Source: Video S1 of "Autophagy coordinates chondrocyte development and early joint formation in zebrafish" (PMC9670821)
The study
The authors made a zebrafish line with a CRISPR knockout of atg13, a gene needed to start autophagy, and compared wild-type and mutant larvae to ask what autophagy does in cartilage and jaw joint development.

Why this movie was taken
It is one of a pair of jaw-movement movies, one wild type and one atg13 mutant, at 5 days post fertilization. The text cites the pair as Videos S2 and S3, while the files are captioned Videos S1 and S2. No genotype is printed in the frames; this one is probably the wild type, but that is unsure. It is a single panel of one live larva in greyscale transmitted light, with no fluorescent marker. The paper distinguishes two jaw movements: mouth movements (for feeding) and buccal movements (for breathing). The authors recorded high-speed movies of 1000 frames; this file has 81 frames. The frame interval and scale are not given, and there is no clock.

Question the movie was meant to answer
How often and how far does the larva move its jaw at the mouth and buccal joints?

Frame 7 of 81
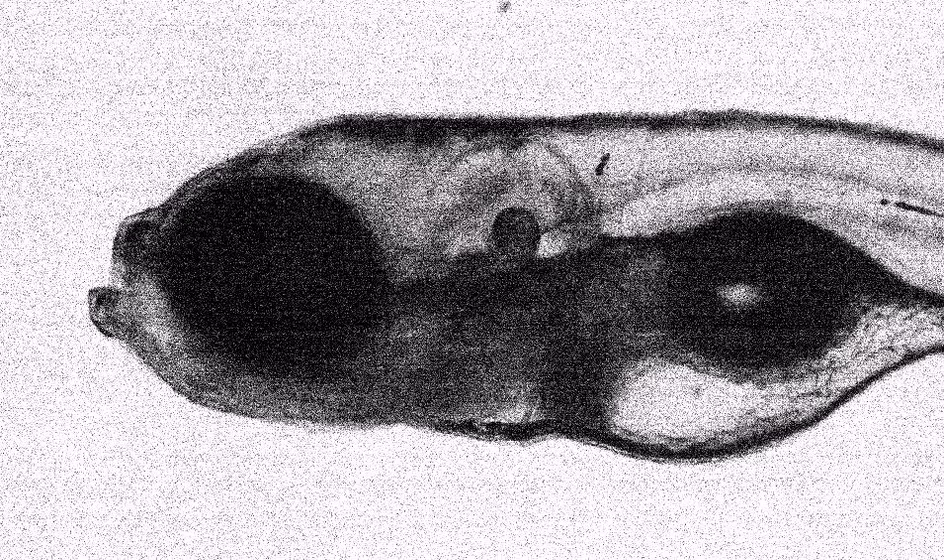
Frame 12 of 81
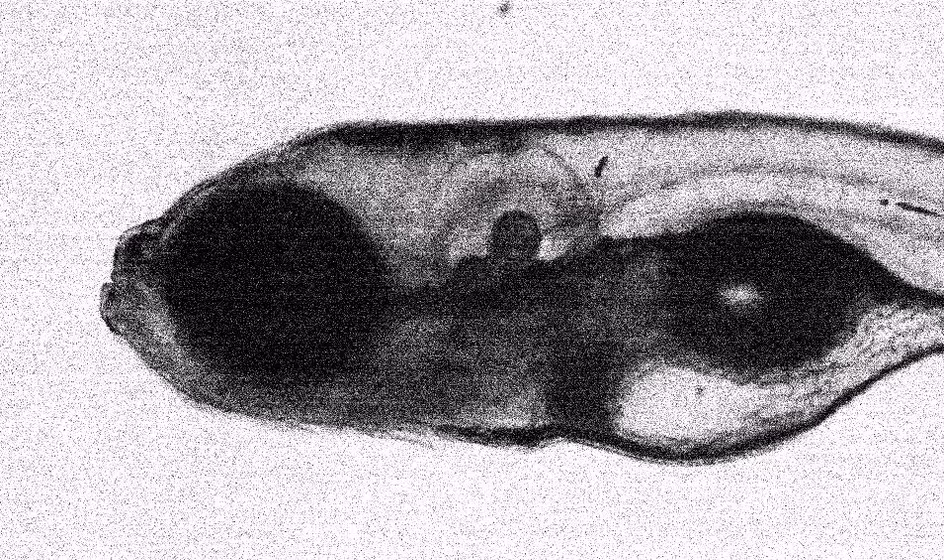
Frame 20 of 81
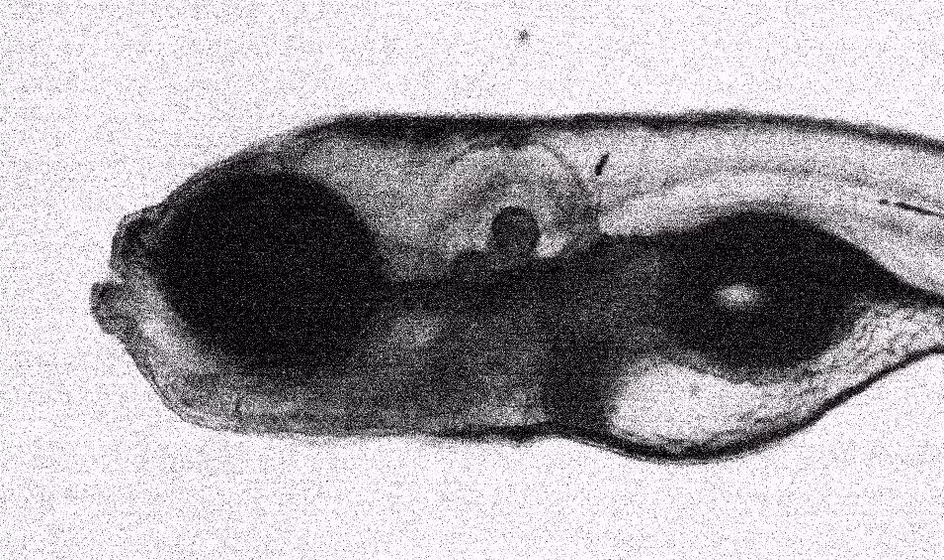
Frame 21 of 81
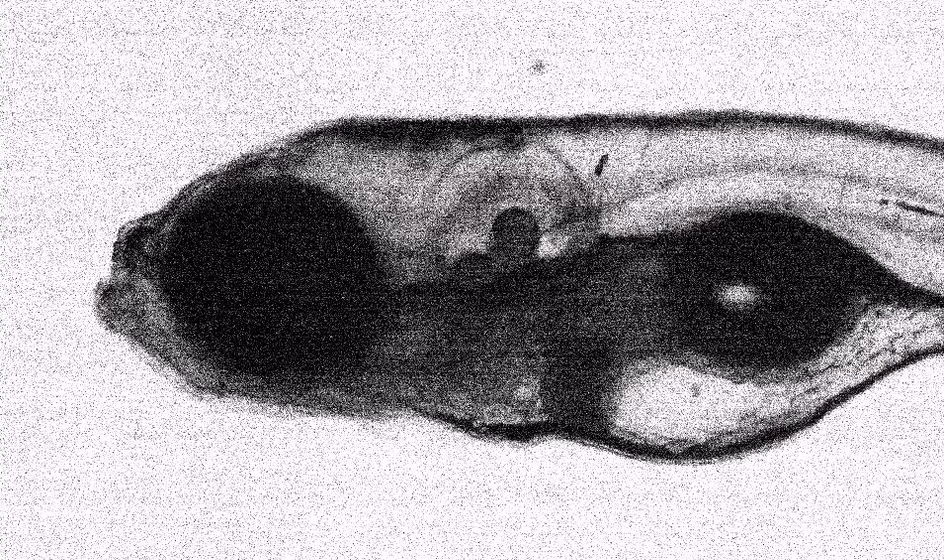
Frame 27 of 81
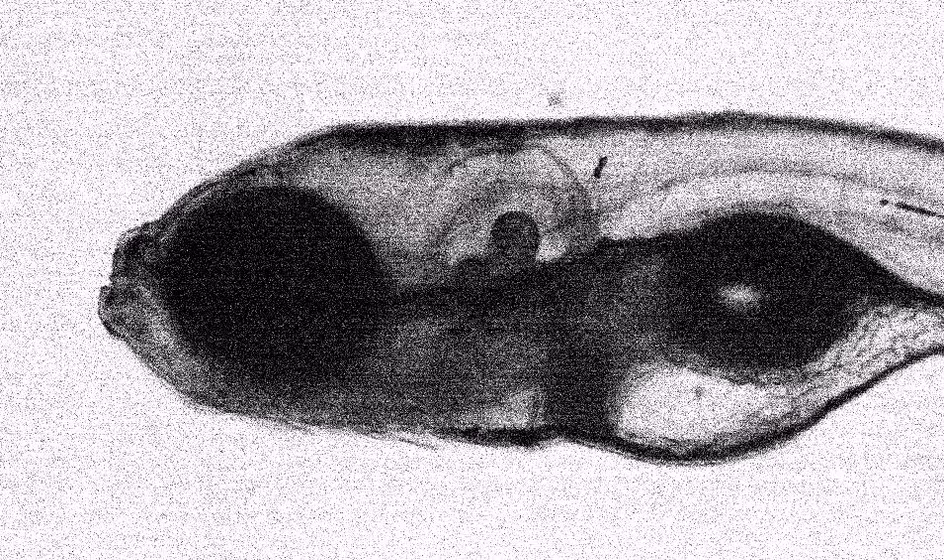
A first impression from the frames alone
A drifting particle moves only during strokes, so it may be an accidental flow tracer for the jaw pump. Seen in frames: the speck is absent in frame 6 and appears at the edge of the field in frame 7, during the first burst. It stays in one place in the shown frames from 10 to 17, while the jaw is shut. It shifts slightly at 19, then moves further at 20, 21 and by 23, toward the dorsal head and tailward by roughly half an eye diameter in all. It then holds still in the shown frames from 26 to 33, and I cannot see it from 34, when the next burst starts. All three changes fall in bursts, with stillness between them. The notes set particles aside and say no flow is visible. Inference: the strokes stir the surrounding water and leave a net displacement, as a pump with a non-reciprocal cycle would. The abrupt stops suggest that viscosity dominates or the medium is thick. The speck is above the head, not at the mouth or gill opening, so it could report water stirred by the head lift rather than flow through the gills.

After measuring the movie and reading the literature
A speck drifts only during breathing bursts
One speck floating above one young zebrafish's head lay almost still between bursts of jaw movement and shifted only during them, so breathing movements probably stirred the water around that fish, although the jaw itself may not be what pushed the speck.

What cannot be decided comes first. Which organ moves the water is untested: that needs beads, a known fast frame rate, and fins removed or held. The case is one speck in one larva, with one of five bursts followed throughout.

A 5-day zebrafish larva, probably wild type, works its jaw in five short bouts separated by rests. A single speck in the water above the ear enters at the top edge in frame 7, in the first bout, and stays within about 2.5 pixels of one spot through frame 18. In the second bout it steps 10, 24, 34 and 35 pixels toward the back and tailward, then stops, having gone about half an eye diameter. It rests through frame 33 and is absent from frame 34, the start of the third bout. All 20 resting steps are 2.7 pixels or less.

How surprising is the timing? All six movement frames fall inside bouts, and 2 of 80 circular shifts do as well, counting the true one. This holds for thresholds 5.2-6.0, but at 6.5 frame 34 drops out. The four tracked steps are really one episode: on three independent onsets 3 of 80 shifts match, and a threshold-free version ranks 7 of 80. Bout frames 8 and 23 show almost no step. So the timing is suggestive rather than strong, and the case was picked for its look.

The likeliest reading is debris carried by stirred water. Neither dirt on the optics nor stage movement fits, because ear and trunk barely move with it. A mucus tether is unlikely, since travel continues one way while the head rises and falls twice. A microbe active by chance remains possible.

The speck heads for the dorsal surface, not the mouth or gill opening, so the "jaw pump" label is not earned. Larval jaw movements are reported to be synchronised with pectoral fin beats (PMC9923008), and larval fins draw distant water toward the trunk (PMC4097112). Fins cannot be identified here, and regional motion does not separate them from the jaw. Neither a non-reciprocal pump nor a thick medium is shown: the supplement gives 1 frame per second, against "high-speed" in the Methods, and flow at this scale in plain water dies within about a second or less (established physics). The speck also pales, consistent with travel in depth.

The source paper counts and measures jaw movements; neither its text nor Figure 3 mentions particles or flow. The second movie has no speck and only small jaw movements, so it is neither repeat nor control. What is left as new is one stop-go trace of body-surface stirring already described for larval breathing.

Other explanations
1. Self-propelled microbe active by chance in bursts (about 10%). For: can leave quickly; weak three-onset timing. Against: 20 of 20 small rest steps.
2. Debris joined to the fish by mucus and dragged (about 7%). Against: one-way travel of about 104 px through two head reversals of about 13 px, no return.
3. Background current, convection or sedimentation unrelated to strokes (about 6%). Against: stop-go pattern. The slow creep at rest could be this or head relaxation.
4. Optics, stage movement or splice (about 2%). Against: ear and trunk do not shift with it; mean brightness steady and no duplicated frame pair.
Among flow drivers, fin, jaw and head lift cannot be separated. Against head lift as the direct driver: the step in frame 19 precedes the lift in frame 20, though sampling is coarse.

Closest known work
Nearest: PMC9923008 (passages read), a review: early larval buccal/opercular movements are synchronised with rapid pectoral fin movements, presumed to raise water flow over the body; hyperventilation is said to raise flow across the skin; Zimmer et al. 2020, cited there, found synchrony at 4 dpf under hypoxia. Same: ventilation stirs external water. Left as new: only a single-particle stop-go trace above the head of one larva.
PMC4097112 (passages read): dye and computation show larval zebrafish fins pull distant fluid toward the trunk. Same direction; differs in being slow swimming without jaw bursts.
PMC7240303 (passages read): simulated larval sea-bream suction; cites larval zebrafish flow visualisation (Pekkan et al. 2016, not opened) with expulsion through the closing mouth. Differs: flow at the mouth.
PMC4203728 (abstract only): buccal pumping in catshark embryos.

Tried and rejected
- Further specks in the water of both movies: none but this one.
- Speck after frame 33: not found beside the body; hiding against the dark back not excluded.
- Optics or stage shift, by registering ear and trunk: rejected. From frame 77 the trunk shifts 2-3 px, after the speck is gone.
- Threshold sweep and three-onset test: robust at 5.2-6.2, fails to include frame 34 at 6.5; three-onset test weak.
- Separating fin from jaw by region: the gill-cover/fin-base region rises in bursts but so do jaw and heart; not decisive.
- S2 as control: no speck, so unusable.
- Micrometres and speed: dropped; no scale, disputed frame rate.

